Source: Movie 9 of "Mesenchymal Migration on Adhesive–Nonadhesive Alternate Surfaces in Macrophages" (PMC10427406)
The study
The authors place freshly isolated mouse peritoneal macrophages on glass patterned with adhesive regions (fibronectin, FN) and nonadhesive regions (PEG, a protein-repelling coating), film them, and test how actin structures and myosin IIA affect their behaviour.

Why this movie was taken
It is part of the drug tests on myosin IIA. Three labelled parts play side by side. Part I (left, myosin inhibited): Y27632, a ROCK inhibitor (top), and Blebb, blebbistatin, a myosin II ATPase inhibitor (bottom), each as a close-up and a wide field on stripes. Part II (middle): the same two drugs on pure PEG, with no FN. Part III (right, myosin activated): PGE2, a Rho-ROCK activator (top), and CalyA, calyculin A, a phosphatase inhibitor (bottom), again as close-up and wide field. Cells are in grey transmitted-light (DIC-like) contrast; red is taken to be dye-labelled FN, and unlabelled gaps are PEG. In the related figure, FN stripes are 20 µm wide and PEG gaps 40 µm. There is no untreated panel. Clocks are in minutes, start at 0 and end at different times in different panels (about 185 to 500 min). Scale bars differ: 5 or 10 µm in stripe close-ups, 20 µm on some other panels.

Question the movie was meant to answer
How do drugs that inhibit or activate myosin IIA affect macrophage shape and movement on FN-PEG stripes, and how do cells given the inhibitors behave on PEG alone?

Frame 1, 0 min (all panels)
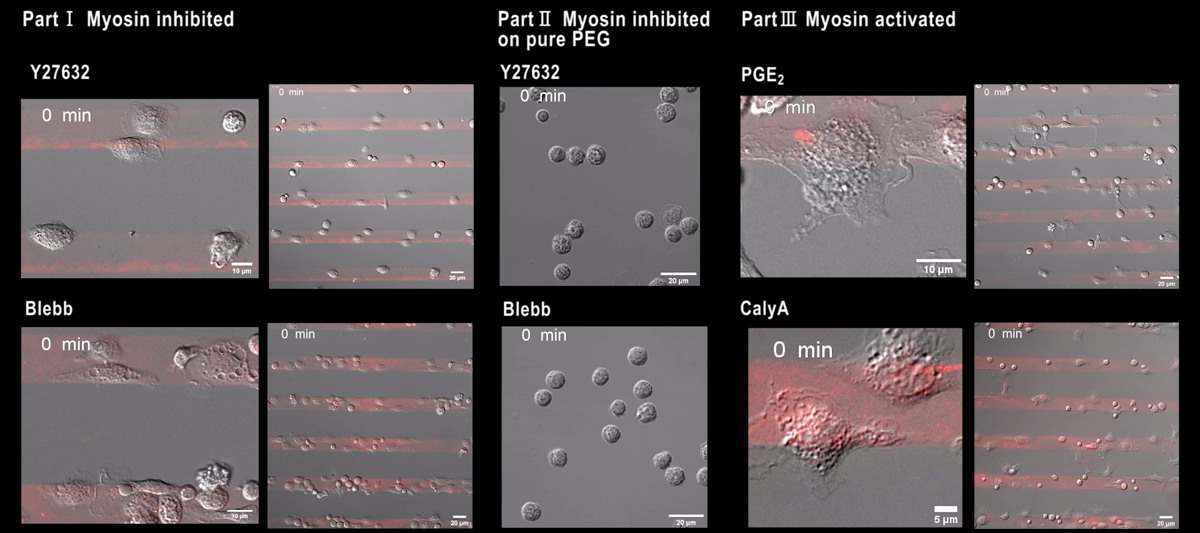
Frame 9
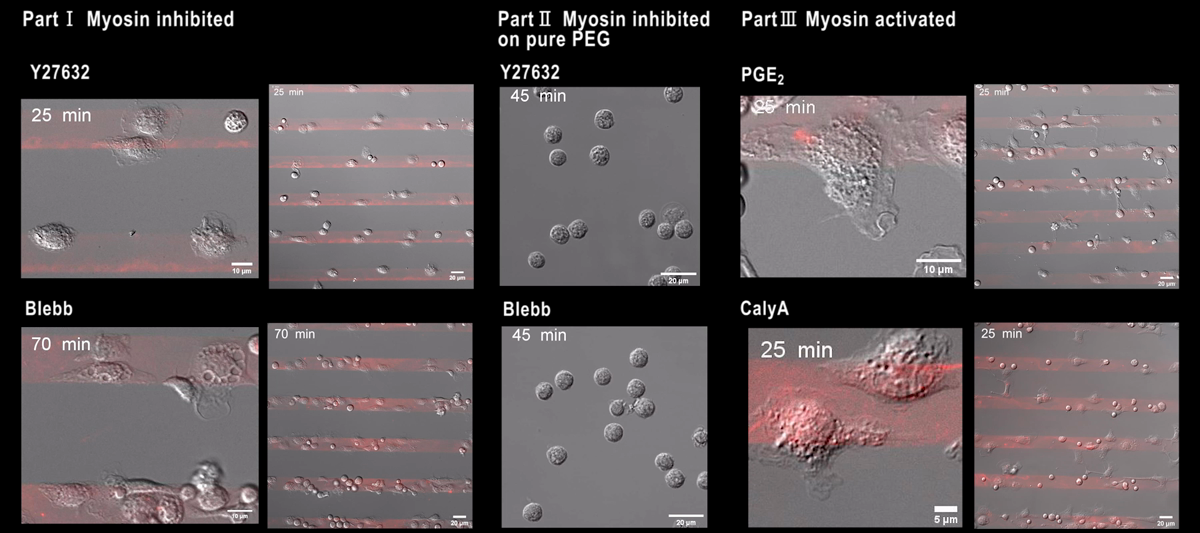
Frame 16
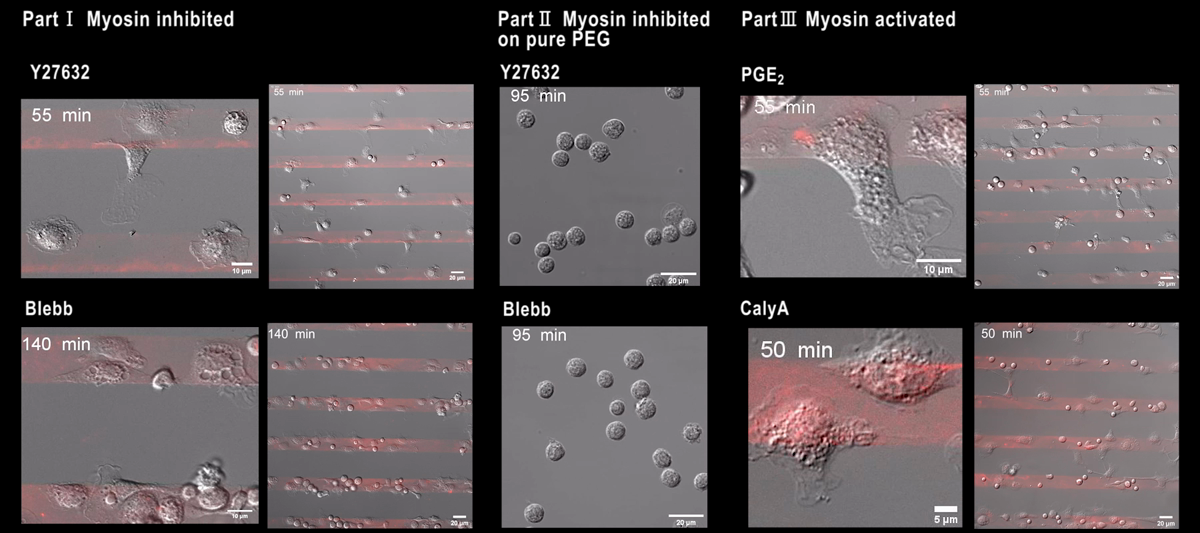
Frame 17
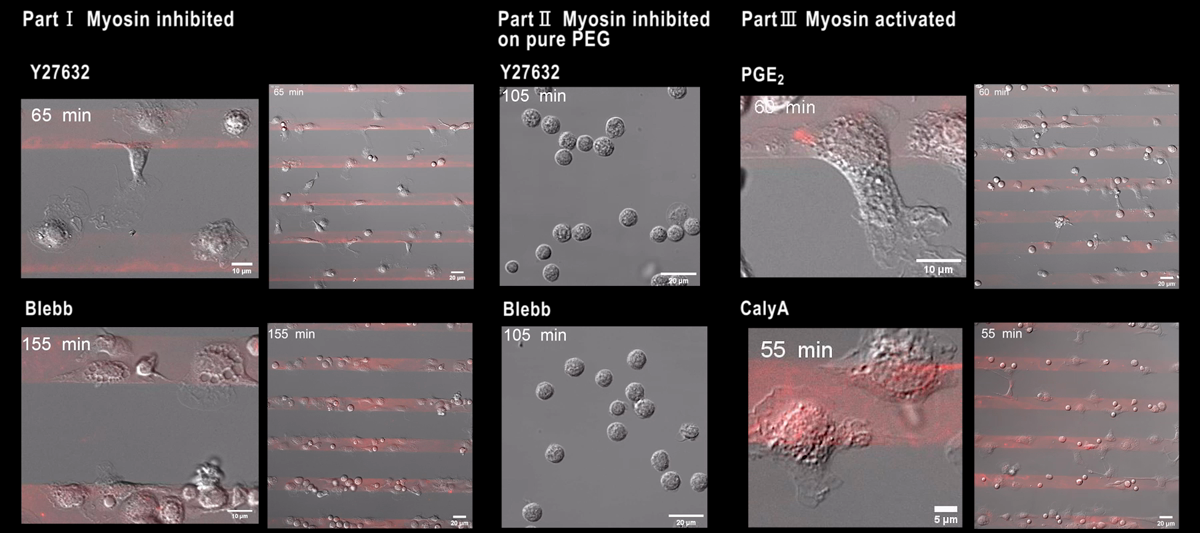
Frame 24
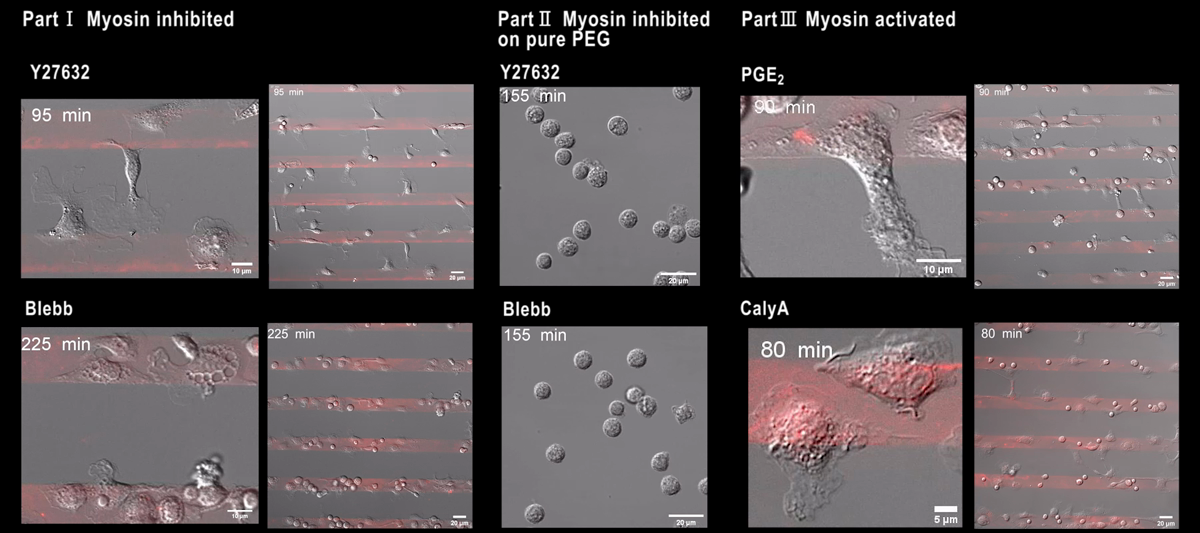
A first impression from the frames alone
The two myosin-pathway inhibitors diverge: ROCK inhibition moves cells onto PEG, blebbistatin barely does. Seen: earlier estimates put cell area over PEG at about 5% rising to 12% in Y27632, but steady near 3% in blebbistatin, although the blebbistatin clock runs more than twice as long. Known: ROCK also acts through LIMK-cofilin and other targets, while blebbistatin blocks the motor itself. Inference: the PEG-invading, elongated phenotype may depend on a ROCK output beyond myosin IIA activity, such as slowed actin turnover or adhesion change. Alternatives: blebbistatin loses activity or becomes toxic in light, the doses are not matched, or seeding differs. The background groups both drugs as 'myosin inhibited', so this split is unexplained.

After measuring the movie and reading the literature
ROCK inhibitor outpaces blebbistatin, as paper plots
In the one field shown per drug, macrophages given a ROCK inhibitor moved onto the non-sticky gaps much more than macrophages given blebbistatin; the paper already plots this difference, blebbistatin cells do still extend onto the gaps, and the cause is untested.

What could not be tested comes first: this movie has one field per drug, no untreated panel, no matched density and no readout of myosin or cofilin. The cause of any difference between the drugs is therefore untested.

What is seen: macrophages on fibronectin stripes were given two drugs that both weaken actomyosin contraction. In the Y27632 field (1 field) the PEG area covered by cells rose from 5.0% to about 18-20%, and the share of cell area on PEG from 0.15 to 0.41. In the blebbistatin field (1 field) coverage went from 5.5% to 6.4%, share 0.10 to 0.11. Direction held at 4 of 4 thresholds, and stripes did not drift.

What speaks against a strong reading: the PGE2 field starts at 16.7%, nearly Y27632's end level, so fields vary widely and only change within a field counts. CalyA stayed flat although the paper counts a fall. The blebbistatin close-up did rise, 18.3 to 30.9%, and a frame-difference test, unreliable in the Y27632 panel, showed no split. Blebbistatin stripes are 65-70% covered by cells, Y27632 stripes 36% falling to 29%.

'Barely does' is too strong. Late in the blebbistatin panels thin lamellae line the stripe edges, one or two bodies leave, and a strand bridges a gap. The paper counts cells that extend: 54.7% in blebbistatin, 35.9% control, 81.7% Y27632. Fig 4D and 4E, N = 6, plot this ordering. The finding is in the source paper as data; the passages I read do not discuss the gap.

The blebbistatin clock is also unsafe as evidence. Fig S6A shows the same cells, and its 100 to 170 min tiles resemble movie times of about 55 to 440 min. Fig 4C is compressed too. I matched these by eye and cannot say which time base is right.

As to cause, a ROCK branch through LIMK and cofilin is reasonable biology but untested. Podosome density rises with both drugs. I found no stated doses for Y27632 or blebbistatin. Labelled fibronectin was excited at 485 nm, within the band that inactivates blebbistatin and harms monocytes in PMC4848558. That study also saw long tails under Y27632 without loss of speed, and modest slowing under blebbistatin.

My judgement: a graded difference, already plotted, probably inflated in this movie by density and measure. The myosin-independent reading stays open at about 0.15. The test is a matched-density dose series with light-stable blebbistatin, phospho-MLC and a LIMK inhibitor.

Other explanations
1. ROCK output beyond myosin IIA (LIMK-cofilin, adhesion; the first reader's idea). Untested. For: ROCK has other substrates (established knowledge); long unretracted tails in Y27632 cells. Against: podosome density rises with both drugs (0.37 and 0.33 against 0.26), so at least that readout is shared. About 0.2.
2. Doses or degree of myosin inhibition not matched. Untested. For: in the Methods and supplement passages read I found suppliers but no Y27632 or Blebb dose or enantiomer. About 0.45 as a contributor.
3. Blebbistatin photo-inactivation. Untested. For: blue light of 450-490 nm degrades it and kills monocytes; this paper excited CF488-FN at 485/20 nm with multichannel acquisition. Against: how often FN was illuminated is unknown; protrusion continues to 500 min without obvious mass death; Fig 4D Blebb keeps rising. About 0.3 as a contributor.
4. Seeding density or field choice. For: two-fold occupancy difference from frame 1; large spread between fields at time 0 (5 to 17%). Against: the N = 6 plot still differs. About 0.6 for part of the movie contrast, low for the plotted contrast.
5. Drift, focus or segmentation artefact. Against: no drift, 4 of 4 thresholds agree, visible by eye. Under 0.05.
These are contributors and not exclusive.

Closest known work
PMC10427406 (source paper, opened): same drugs, same cells; reports the difference in numbers, without an explanation. What is left as new: only the unexplained cause, which this movie cannot test, and the clock mismatch between movie and figure.
PMC4848558 (opened), nearest other paper: human blood monocytes; Y-27632 left speed unchanged and made elongated trailing ends, S-blebbistatin modestly reduced speed; blue light destroys blebbistatin and is toxic. Same: the two inhibitors differ in leukocytes, long tails under ROCK inhibition. Differs: human monocytes, chemotaxis, no nonadhesive gaps.
PMC7415145 (opened): Y-27632 and blebbistatin derivatives affect myosin 2 diffusion differently. Same: drugs not interchangeable. Differs: stress fibres, not macrophage migration.
PMC4510849 (abstract only): ROCK inhibition blocks neural tube closure while myosin II inhibition does not. Same logic, other tissue.
PMC9888688 (abstract only): Y-27632 increases stellate cell migration; no blebbistatin comparison seen in the abstract.

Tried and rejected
Frame-difference measure of lamella activity on PEG: rejected because Y27632 panel noise was 4.88 against about 0.2-0.3 elsewhere; its cumulative values (Y 6.9%, Blebb 5.8%) did not show the split. Comparing levels between fields: rejected because PGE2 starts at 16.7%. Stripe drift and repeated frames as cause: rejected. Printed clocks at face value: rejected after visual matching to Fig 4C and S6A. Untreated Movies S1 and S7 as a numeric baseline: not done, since magnification, density and pattern differ. Per-cell counts in the wide fields: not done; Blebb cells overlap too much to separate. Searches for a macrophage Y27632-versus-blebbistatin comparison on nonadhesive gaps found only the source paper.

